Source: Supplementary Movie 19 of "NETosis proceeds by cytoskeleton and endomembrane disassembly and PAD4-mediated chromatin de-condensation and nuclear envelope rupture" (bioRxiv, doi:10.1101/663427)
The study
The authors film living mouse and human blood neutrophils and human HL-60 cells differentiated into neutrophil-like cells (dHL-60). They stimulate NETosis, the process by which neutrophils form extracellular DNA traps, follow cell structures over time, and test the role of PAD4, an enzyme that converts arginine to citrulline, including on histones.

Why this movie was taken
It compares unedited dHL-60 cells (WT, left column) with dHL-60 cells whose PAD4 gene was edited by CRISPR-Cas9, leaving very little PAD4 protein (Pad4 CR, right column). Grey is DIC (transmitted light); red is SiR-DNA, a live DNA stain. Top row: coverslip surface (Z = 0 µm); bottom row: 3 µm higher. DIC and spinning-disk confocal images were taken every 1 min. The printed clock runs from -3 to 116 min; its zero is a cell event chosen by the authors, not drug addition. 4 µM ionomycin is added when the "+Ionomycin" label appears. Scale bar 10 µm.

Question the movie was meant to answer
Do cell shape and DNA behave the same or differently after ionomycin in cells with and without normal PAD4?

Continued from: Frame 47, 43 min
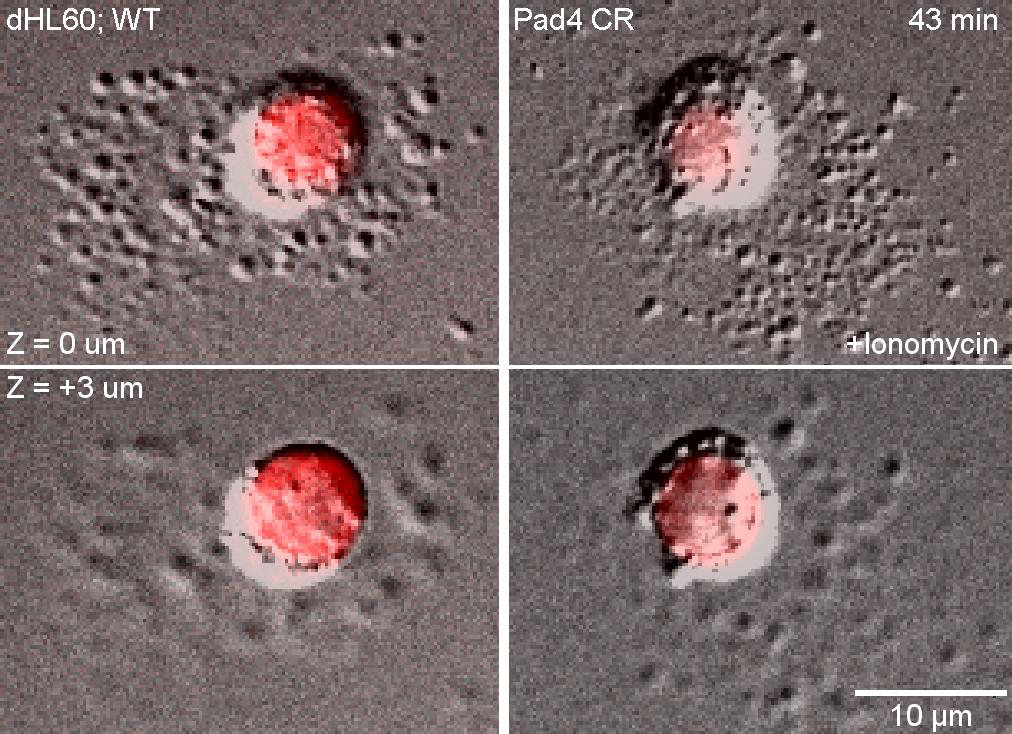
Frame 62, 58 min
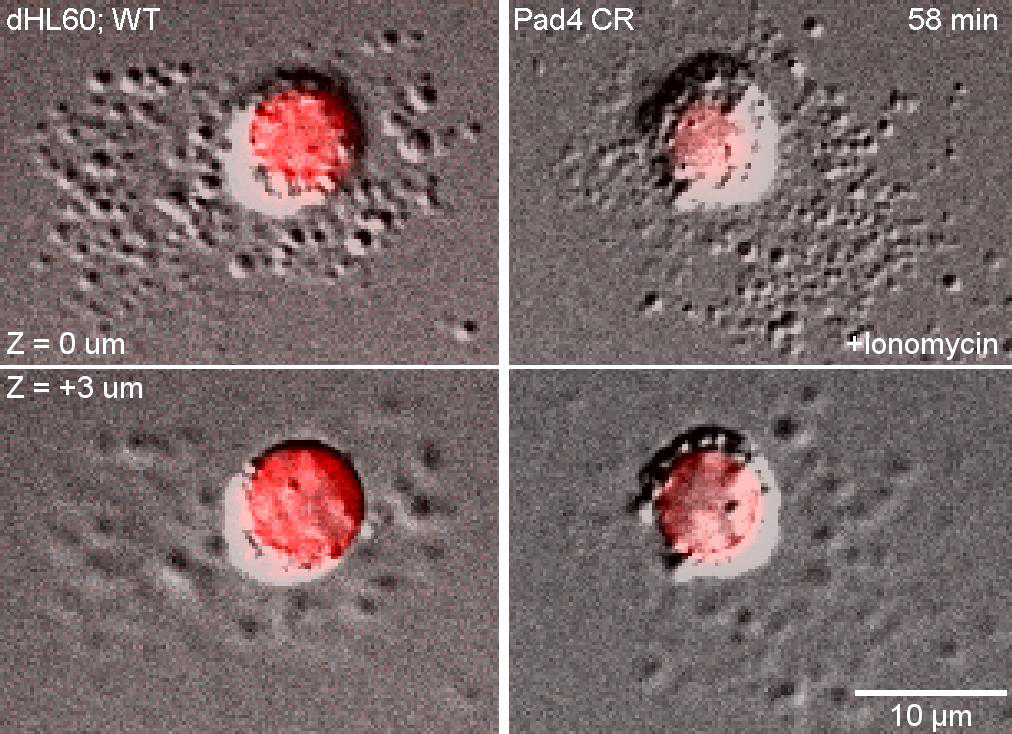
The WT chromatin stays expanded after its rapid change at 42 min, and something still confines it, probably the remaining plasma membrane or cortex. Its SiR-DNA keeps a smooth, round border 3 µm up, closely following the body margin on one side, while the body itself stays the same size. In other neutrophils the plasma membrane likewise holds back expanded chromatin for a time (PMC6138659). At the glass the DNA fills slightly more of the body, consistent with slow further loosening or with chromatin settling lower.

The WT SiR-DNA signal also gradually becomes about a tenth stronger 3 µm up without the chromatin shrinking, which argues against recondensation. The compact low-PAD4 nucleus strengthens by about the same fraction, so this is probably slow dye loading common to both cells and does not report opened chromatin. No SiR-DNA extends among the shed vesicles, so decondensation has not yet led to visible DNA release.

The low-PAD4 cell does not otherwise change: its body stays rough and its nucleus compact, 45 min after collapse. This makes a brief delay less likely, but not a long one, and still compares only one cell per genotype.

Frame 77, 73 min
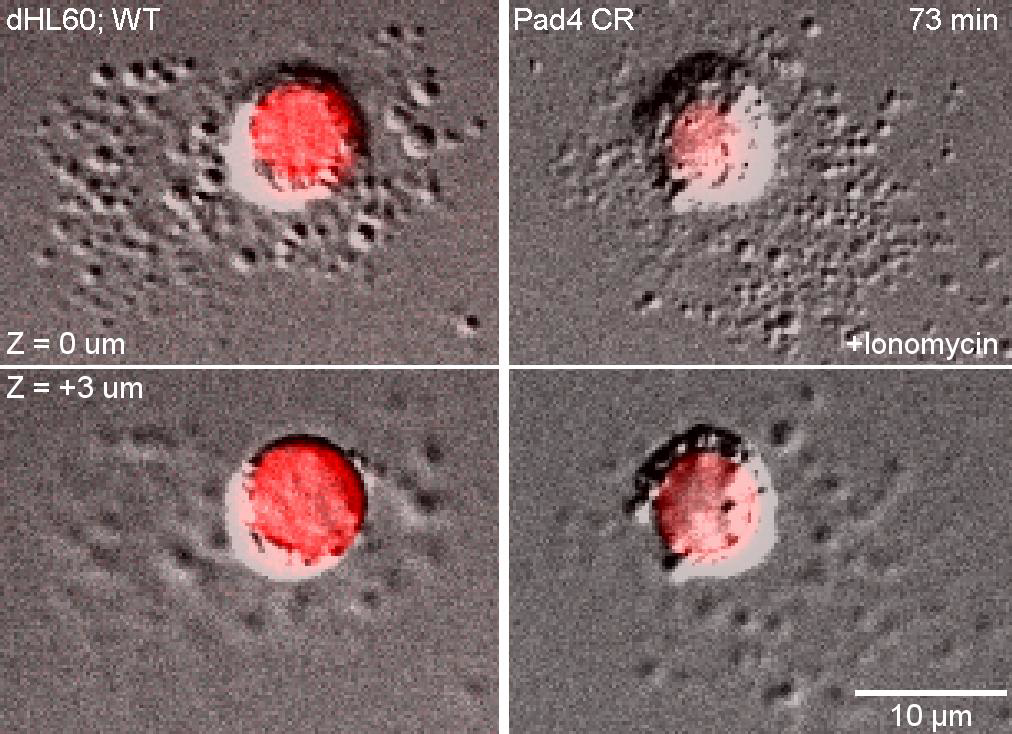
The WT chromatin goes on loosening slowly inside a boundary that still holds. Its SiR-DNA becomes more even 3 µm up, where a small dark gap fades, as if chromatin were filling the remaining unstained spaces. The disc barely widens, from 8.8 to 9.1 µm 3 µm up and slightly more at the glass, while the body around it keeps its size. Changing DIC relief beneath the overlay may add to the smoother look.

At 71 min the rim seems to bulge on one side, but a small mobile vesicle is touching it there; unlabelled vesicles lie at other places along the rim a minute or two later, and the outline is round. This is more likely a passing vesicle than chromatin pressing on a weak site, and no SiR-DNA spreads among the vesicles, so it is not rupture. Decondensation and release are therefore separate steps in this cell, now about 30 min apart at least.

The low-PAD4 nucleus is still compact, bounded and unchanged in size an hour after collapse, although its SiR-DNA keeps strengthening slowly. This is again consistent with decondensation needing PAD4.

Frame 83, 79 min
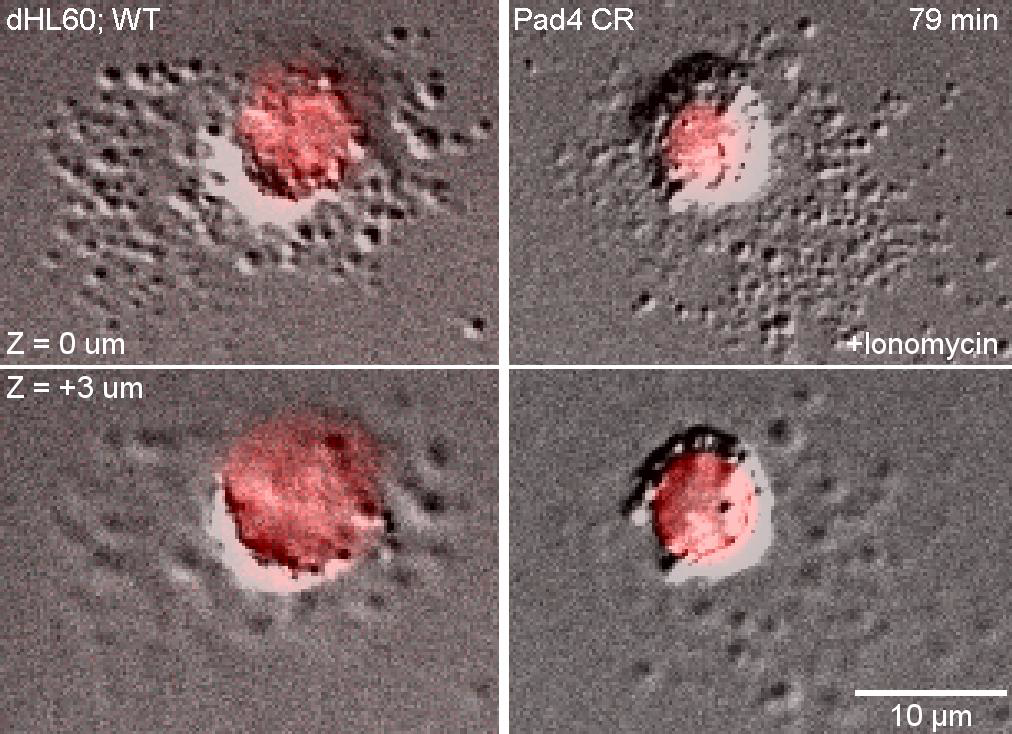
The WT cell now probably ruptures its plasma membrane and releases chromatin, the extracellular DNA step of NETosis. It holds steady until 76 min; by 77 min its SiR-DNA is about 40% dimmer and roughly a fifth wider 3 µm up, with a diffuse border on one side where the sharp DIC edge has vanished. The opposite side keeps its relief, suggesting a local opening with part of the cell remnant still in place. Swelling of confined, decondensed chromatin probably supplied the push once the barrier failed, as proposed for other neutrophils (PMC6138659). The sudden step supports rupture over stretching of an intact membrane, though the membrane is unlabelled.

The released DNA then spreads only slightly, remaining a cohesive cloud attached to the remnant. It widens more 3 µm up than at the glass, and most shed vesicles stay in place, so it mainly expands above them. Release follows the expansion inside the cell by about 35 min.

The low-PAD4 cell keeps its compact nucleus, consistent with PAD4 being needed for decondensation and therefore release.

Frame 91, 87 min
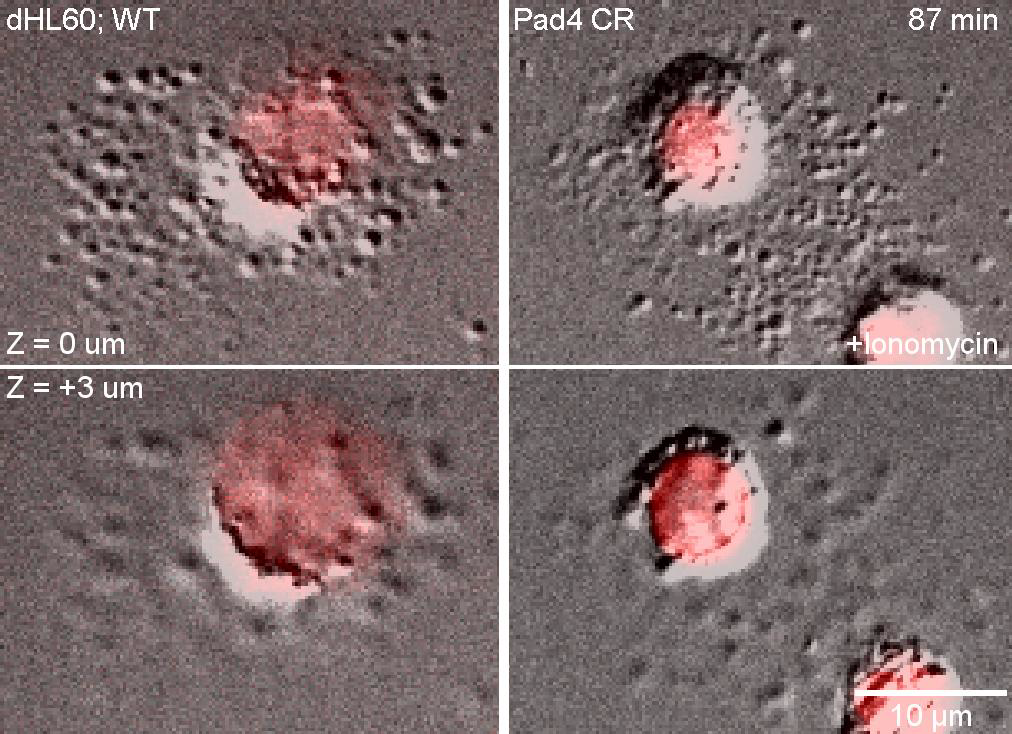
The WT chromatin keeps swelling outside the cell, now gradually rather than in a jump. From 79 to 87 min its SiR-DNA widens 3 µm up from roughly 10–11 to 12–13 µm and grows steadily dimmer, as expected if the same DNA occupies more space. The low-PAD4 nucleus does not dim in parallel, which argues against bleaching. Expansion includes the side that opened, where the border is diffuse; the opposite rim keeps its relief and still anchors the cloud. At the glass the DNA mainly dims, and most shed vesicles stay put, so the cloud still grows above them. Freed chromatin probably behaves as a tangled, hydrating gel that swells but stays cohesive.

The low-PAD4 cell holds its compact, bounded nucleus, ten minutes after WT release. A round cell with SiR-DNA-stained chromatin enters nearby at 86–87 min, its stained edge advancing about 9 µm in a minute without a visible leading lamella, so it is probably drifting.

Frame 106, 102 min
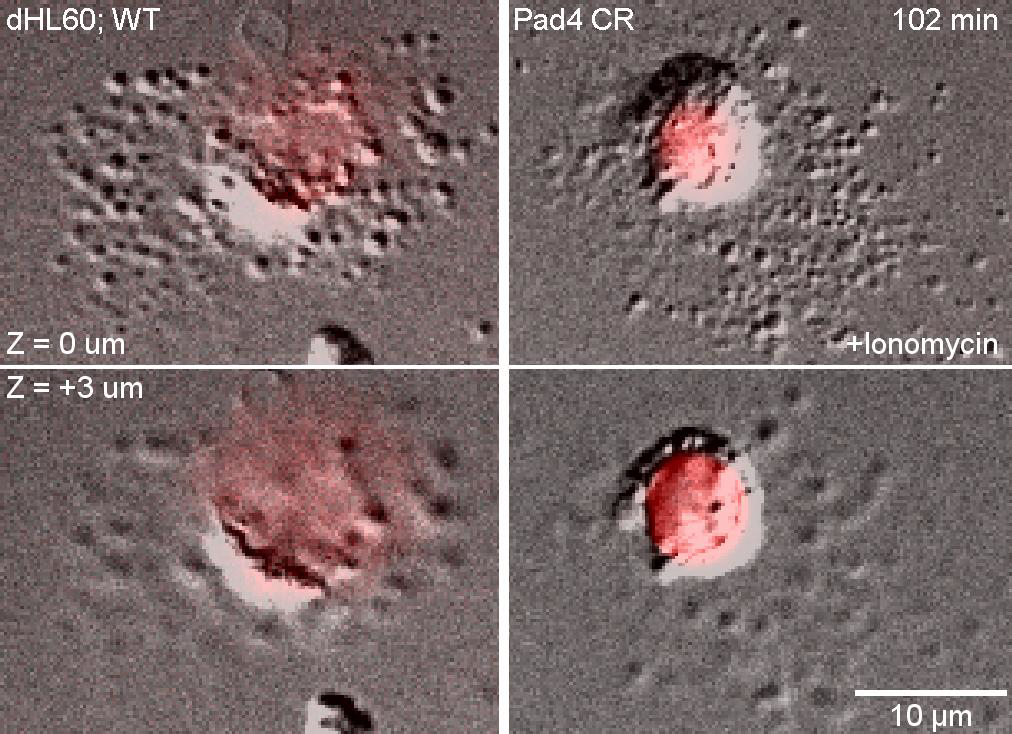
The released WT chromatin keeps swelling and loses its round shape, probably because little membrane or cortex is left to confine the hydrating DNA gel. Between 87 and 102 min its faint SiR-DNA outline widens 3 µm up from about 13 to nearly 16 µm across, gradually and without a second jump, while dimming further and fading into the medium with an uneven border. On the opened side it now reaches the limit of the imaged field, so its full extent there is unknown. At the glass a diffuse halo also spreads around a denser core, mostly toward the opened side, so expansion is no longer limited to the upper plane. The rim opposite still anchors the cloud, and most vesicles stay on the glass.

A thin, ring-shaped structure about 3 µm across lies at the cloud's open edge, faint at the glass from about 87 min and clear 3 µm up by 99 min, without strong DIC relief. It is probably a nearly empty membrane vesicle, perhaps resealed plasma membrane or nuclear envelope, though neither is labelled.

The low-PAD4 nucleus remains compact, bounded and bright, about 25 min after WT release. The passing cell leaves by 92 min, which supports drift.

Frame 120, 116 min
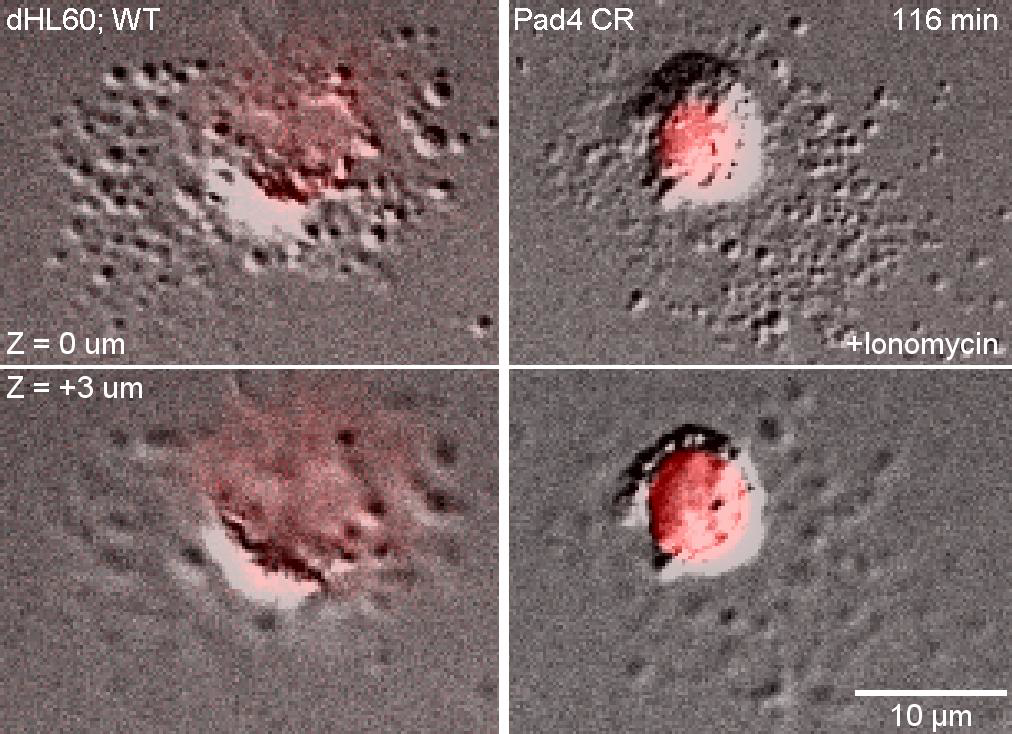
The released WT chromatin goes on thinning out, while its visible width across the cloud levels off. Between 102 and 116 min its faint SiR-DNA outline stays near 16 µm across 3 µm up, while continuing to dim and fade into the medium. This is not enough to call a swelling limit: on the opened side the cloud runs out of the imaged field, and DNA above the imaged planes is not seen. Dimming with so little widening suggests that DNA keeps spreading in those unseen directions, though digestion or loss of loose strands could contribute; a gel whose tangled strands resist further stretching is also possible. The low-PAD4 nucleus stays bright, again arguing against bleaching. The ring-shaped vesicle shifts slightly outward and becomes less distinct, perhaps pushed by the swelling gel. The opposite rim still anchors the cloud among largely stationary shed vesicles.

The low-PAD4 cell ends with a compact, bounded nucleus, over 100 min after its collapse. Both cells thus shed vesicles, rounded and collapsed, but only WT visibly decondensed and released chromatin. This supports calcium driving the early steps with little PAD4 and PAD4 promoting the later ones, within the limits of one cell each.

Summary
Neutrophil-like cells keep DNA compact inside a nuclear envelope, plasma membrane and actin cortex. Ionomycin-driven calcium entry probably disrupts these layers and activates PAD4, which loosens chromatin. Before the drug label, both cells were spread and polarised. From -1 to 1 min both lost their spread edges, left fields of DNA-free vesicles on the glass and rounded up; the clock may be aligned to this event, so a one-minute gap is not a drug latency. Each body later became smaller and rougher in one step, the low-PAD4 cell at 13 min and WT by 25 min, probably through loss of cytosol.

The cells then diverged. WT chromatin became brighter and more even, then expanded abruptly at 42 min, probably after a nuclear barrier failed, yet stayed confined for about 35 min. At 77 min the cell apparently opened on one side and released chromatin, which swelled to a faint cloud about 16 µm across by 116 min, anchored to a remnant rim and reaching the limit of view on the opened side. The low-PAD4 nucleus stayed compact and bounded, although its SiR-DNA signal slowly strengthened after 36 min.

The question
The early shape changes are alike and the DNA outcome differs. Both cells shed vesicles and rounded (1 min) and both collapsed (36 min), so calcium can drive these steps with very little PAD4. WT chromatin then expanded inside the cell (73 min) and spread outside it (116 min), while the low-PAD4 nucleus kept its size and border in both frames. The contrast within this pair is clear, but the question is only partly answered: with one cell per genotype, the movie cannot separate a PAD4 effect from cell-to-cell variation or a delay beyond 116 min. It also shows neither citrullination, the lamina nor the plasma membrane directly.

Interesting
First, expanded WT chromatin stayed confined for about 35 min before sudden one-sided release. The plasma membrane or residual cortex may be a separate final barrier that fails at a weak site. The delay is clear, the barrier's identity uncertain. Membrane, actin and lamin reporters with an impermeant dye or dextran could identify it; softening or stabilising actin should shift release time.

Second, the low-PAD4 cell collapsed about 11 min before WT, yet never released DNA. Collapse may be PAD4-independent and insufficient for release, or low PAD4 may hasten it. The order is clear, its cause is not: WT collapsed just as a drifting cell passed close by, which may have set its timing. Many cells, PAD4 rescue and a cytosolic leakage reporter would test this.

Third, the low-PAD4 nucleus brightened by about half from 36 to 116 min without widening, and WT's confined chromatin brightened by a similar fraction from 43 to 76 min. Shared, slow dye loading is the simplest explanation, though subtle chromatin loosening could add to it. Brightness alone therefore cannot report decondensation; size, texture and border are safer. Tagged histone and chromatin-accessibility assays would separate dye loading from loosening.

